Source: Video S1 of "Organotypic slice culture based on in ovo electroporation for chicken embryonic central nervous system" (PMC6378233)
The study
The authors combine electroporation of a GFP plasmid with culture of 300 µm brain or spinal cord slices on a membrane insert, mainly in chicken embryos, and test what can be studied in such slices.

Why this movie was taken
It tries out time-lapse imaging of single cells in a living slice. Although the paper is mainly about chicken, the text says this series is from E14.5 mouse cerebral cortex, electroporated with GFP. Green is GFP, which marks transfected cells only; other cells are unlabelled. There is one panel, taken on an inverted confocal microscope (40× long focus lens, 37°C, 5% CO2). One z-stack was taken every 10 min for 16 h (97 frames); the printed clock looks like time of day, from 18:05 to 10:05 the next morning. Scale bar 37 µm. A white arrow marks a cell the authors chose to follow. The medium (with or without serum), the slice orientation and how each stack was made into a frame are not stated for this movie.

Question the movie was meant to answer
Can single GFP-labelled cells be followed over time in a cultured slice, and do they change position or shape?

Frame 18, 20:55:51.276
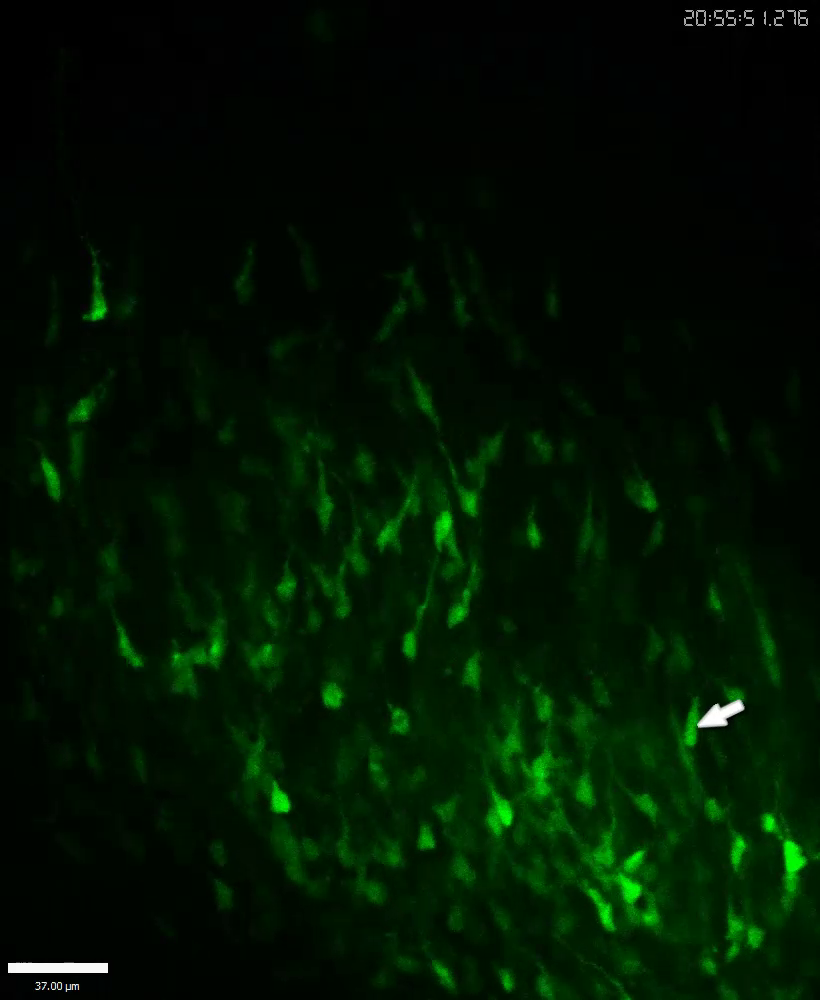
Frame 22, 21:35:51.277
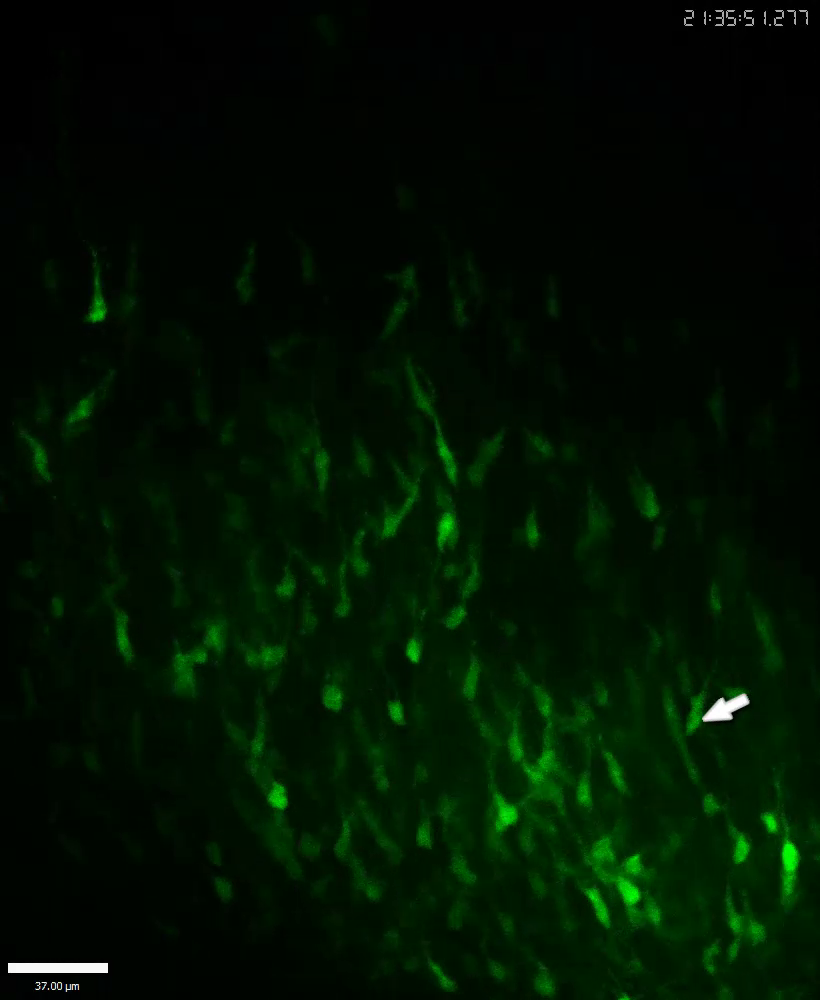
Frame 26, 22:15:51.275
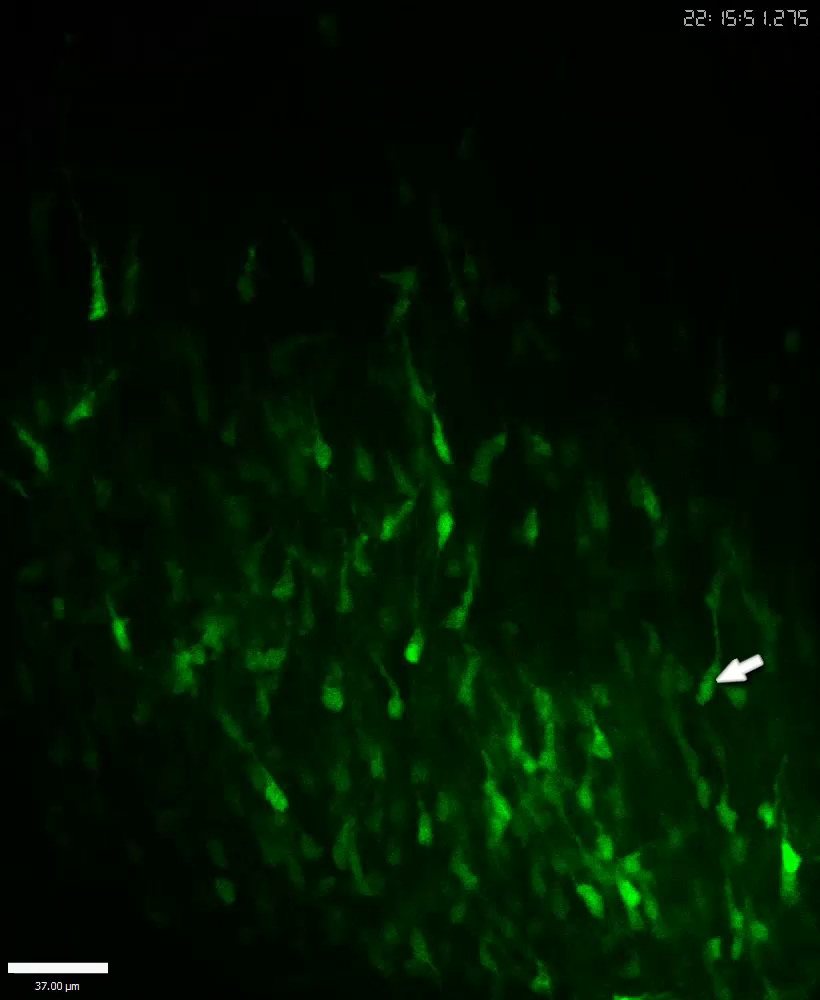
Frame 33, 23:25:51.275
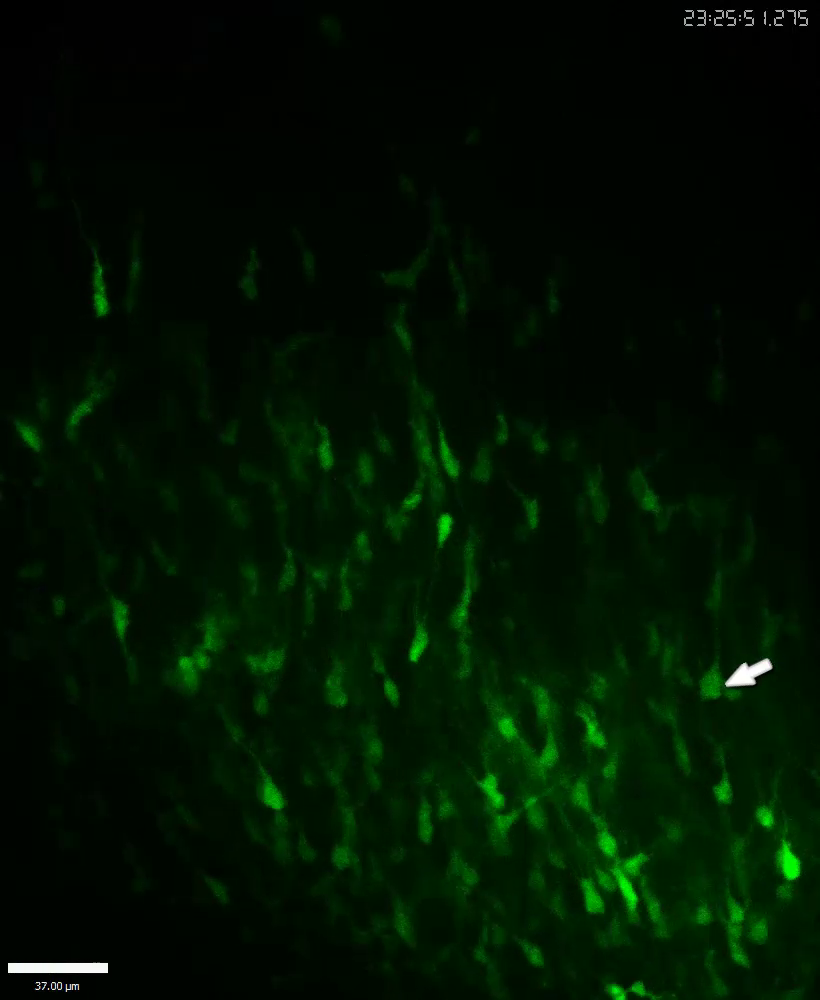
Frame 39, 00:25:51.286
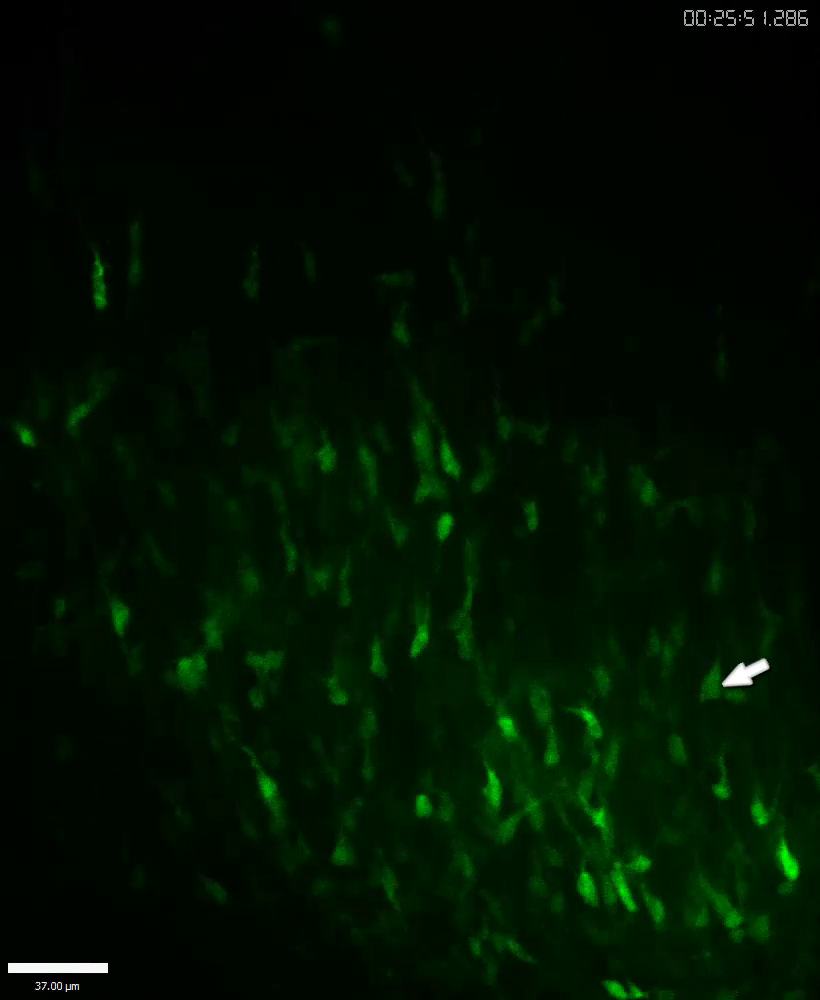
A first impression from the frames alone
The arrowed neuron stops at the level where another labelled neuron is already parked, and both later leave upward. Seen in frames: a small soma sits at nearly the same spot in the sampled frames from about 20:45, before the arrowed neuron arrives, and is still there around 04:15, though it changes between oval and spindle. The arrowed neuron climbs until about 22:15 to 22:35, then stops almost level with it and broadens for about four hours. The arrowed marker jumps ahead at 02:55, and the neighbour climbs about 13 to 15 µm only after 05:25. The notes treat the neighbour only as an overlap problem. Inference: a shared halt could reflect a local barrier or stop cue, contact between the two cells, or a common fibre used in turn. It also suggests that a neuron can pause for many hours and still resume, so a long pause is not proof of settling. Chance proximity in a projected stack remains possible.

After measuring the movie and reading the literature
Neuron halts beside a parked neighbour, then both resume
In one living slice of embryonic mouse cortex, a migrating neuron stopped for about four and a half hours beside another labelled neuron that was already parked, then jumped upward and the neighbour followed, but this is a single pair, and tests on the other trackable cells gave no sign that neighbours or fixed sites make cells stop.

What cannot be tested comes first: the movie has no depth, and glia and untransfected cells are dark, so contact, barrier and shared fibre all remain untested causes. What follows concerns one pair in one movie.

The event is real. The arrowed neuron climbs about 31 µm in 4.3 h, with some tissue movement possibly included, then stays within 6–7 µm from frame 26 to 53 while its spindle body becomes broad. A second labelled soma lies about 9–10 µm to its right. It is one continuous object and holds within about 4 µm for roughly eight hours, probably after climbing there itself.

The arrowed cell leaves by a jump of about 20 µm. Because the arrow leaps in one frame, I tested whether the authors had changed cells. A spot waited at the destination from frame 49, and between frames 53 and 54 the old soma loses light while the spot gains about as much. This is the known sequence of swelling and nuclear jump. The neighbour then tilts toward the vacated path, creeps from about frame 60, and rises 13 µm in frames 69–73 to end against the other's new position. That following step was not in the first report.

Broader claims do not gain support. Of cells trackable through a 4 h window, 37/59 to 50/64 stayed within 4.8 µm; counting lost cells as unknown, pausing is shown for 22–32% of detections. A long pause is therefore common, though how common is uncertain. At the halt the arrowed cell's neighbour was at 27.2 px, against a median of 27.5 px for others. Neighbour distance did not predict pausing, and pause sites did not cluster in three shuffle tests.

Some measurements lean the other way. Close pairs move together weakly (r 0.18), falling to 0.12 with an interval including zero when joined spots are removed. Six climb-then-halt events had slightly closer neighbours. After 15 departures, 1 of 4 scorable neighbours followed, against 30 of 245 distant cells. None decides the matter, so one cell following another along a shared path stays open.

That neurons pause for hours and resume is established. The paper displays the halt in Figure 7 but writes of neurons 'uniformly moving outwards'; for this cell that wording is wrong. Verdict: a sound observation of ordinary stop-and-go migration, plus an anecdotal stop-and-follow pair.

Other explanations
1. Shared path used in turn (same fibre or fascicle), no stop cue: about 18%. For: N tilts toward A's track at f49–f53, moves left about 10 px and jumps to A's new site; the weak pair correlation above. After 15 automatically found departures of a paused cell there were only 4 neighbours within 32 px to score: 1 of 4 rose ≥15 px in 2 h, against 30 of 245 distant cells; medians 10.5 and 1.0 px. Too few to decide. Against: one pair, no fibre label.

2. Contact arrest or local barrier: about 5%. For: same level and apparent abutment for 4.5 h. Against: neighbour distance does not predict pausing; pause sites not clustered; six climb-then-halt events, A among them, had neighbours at median 25 px versus 27.5–32 px for other cells, a small difference on six events that is in the direction of this rival but not significant by any test run; A drifts slowly upward during the pause.

3. Arrow switches to another cell at f54: about 5%. For: the spot exists beside the soma from f49 and the arrow leaps about 50 px. Against: paired loss and gain of light; the paper's 9 h panel shows the same upper body, though that uses the authors' own arrow.

4. Drift, refocus or splice: about 2%. Rejected at the key steps, but the lower right moved about 16 px up in the first 8 frames, so early climbs of A and N may include tissue movement.

Chance overlap at different depths is compatible with the best explanation and cannot be excluded.

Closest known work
Nearest, opened: PMC7596244. Macaque cortical slices show saltatory locomotion with pauses 'as reported in mouse', and it states that new mouse neurons pause 48 h in the SVZ before resuming. Same: pause and resume. Differs: species; no paired halt or following in the passages read; a stricter pause rule (<3.5 µm in 6 h), which A, at 6–7 µm in 4.5 h, would not meet.
Opened: PMC5532600, swelling, nuclear elongation and jump: same as A's restart, nothing on neighbours in the passages read. PMC4231986, multipolar cells stay a day or more, then resume. PMC4682034, slowly and rapidly exiting populations. PMC7527468, adhesion and repulsion between neighbouring neurons affect migration and clustering: a mechanism class, not this event.
Opened, no matching passage: PMC7822038, PMC10797208, PMC10957175. Abstract only: PMC5847171, pausing of interneurons.
What is left as new: only the stop-and-follow sequence in one pair; no match in titles and abstracts searched.

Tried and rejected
Registration of four regions for drift at the halt and jumps: no sufficient shift (a check failed on a software argument). Automatic shape measurement of the neighbour: fused with the arrowed cell in many frames, not used. Closer neighbours in pausing cells: no difference. Closer neighbours at climb-then-halt: six events, 25 versus 27.5–32 px, inconclusive. Pair motion correlation: positive under 32 px, weaker and with an interval including zero once joined spots are removed. Follow-after-departure: 4 neighbours, inconclusive. Pause-site clustering against shuffled labels: none found in three windows; no planted cluster was used as a positive control, so weak clustering could be missed. Identity after f70: too dim to commit.

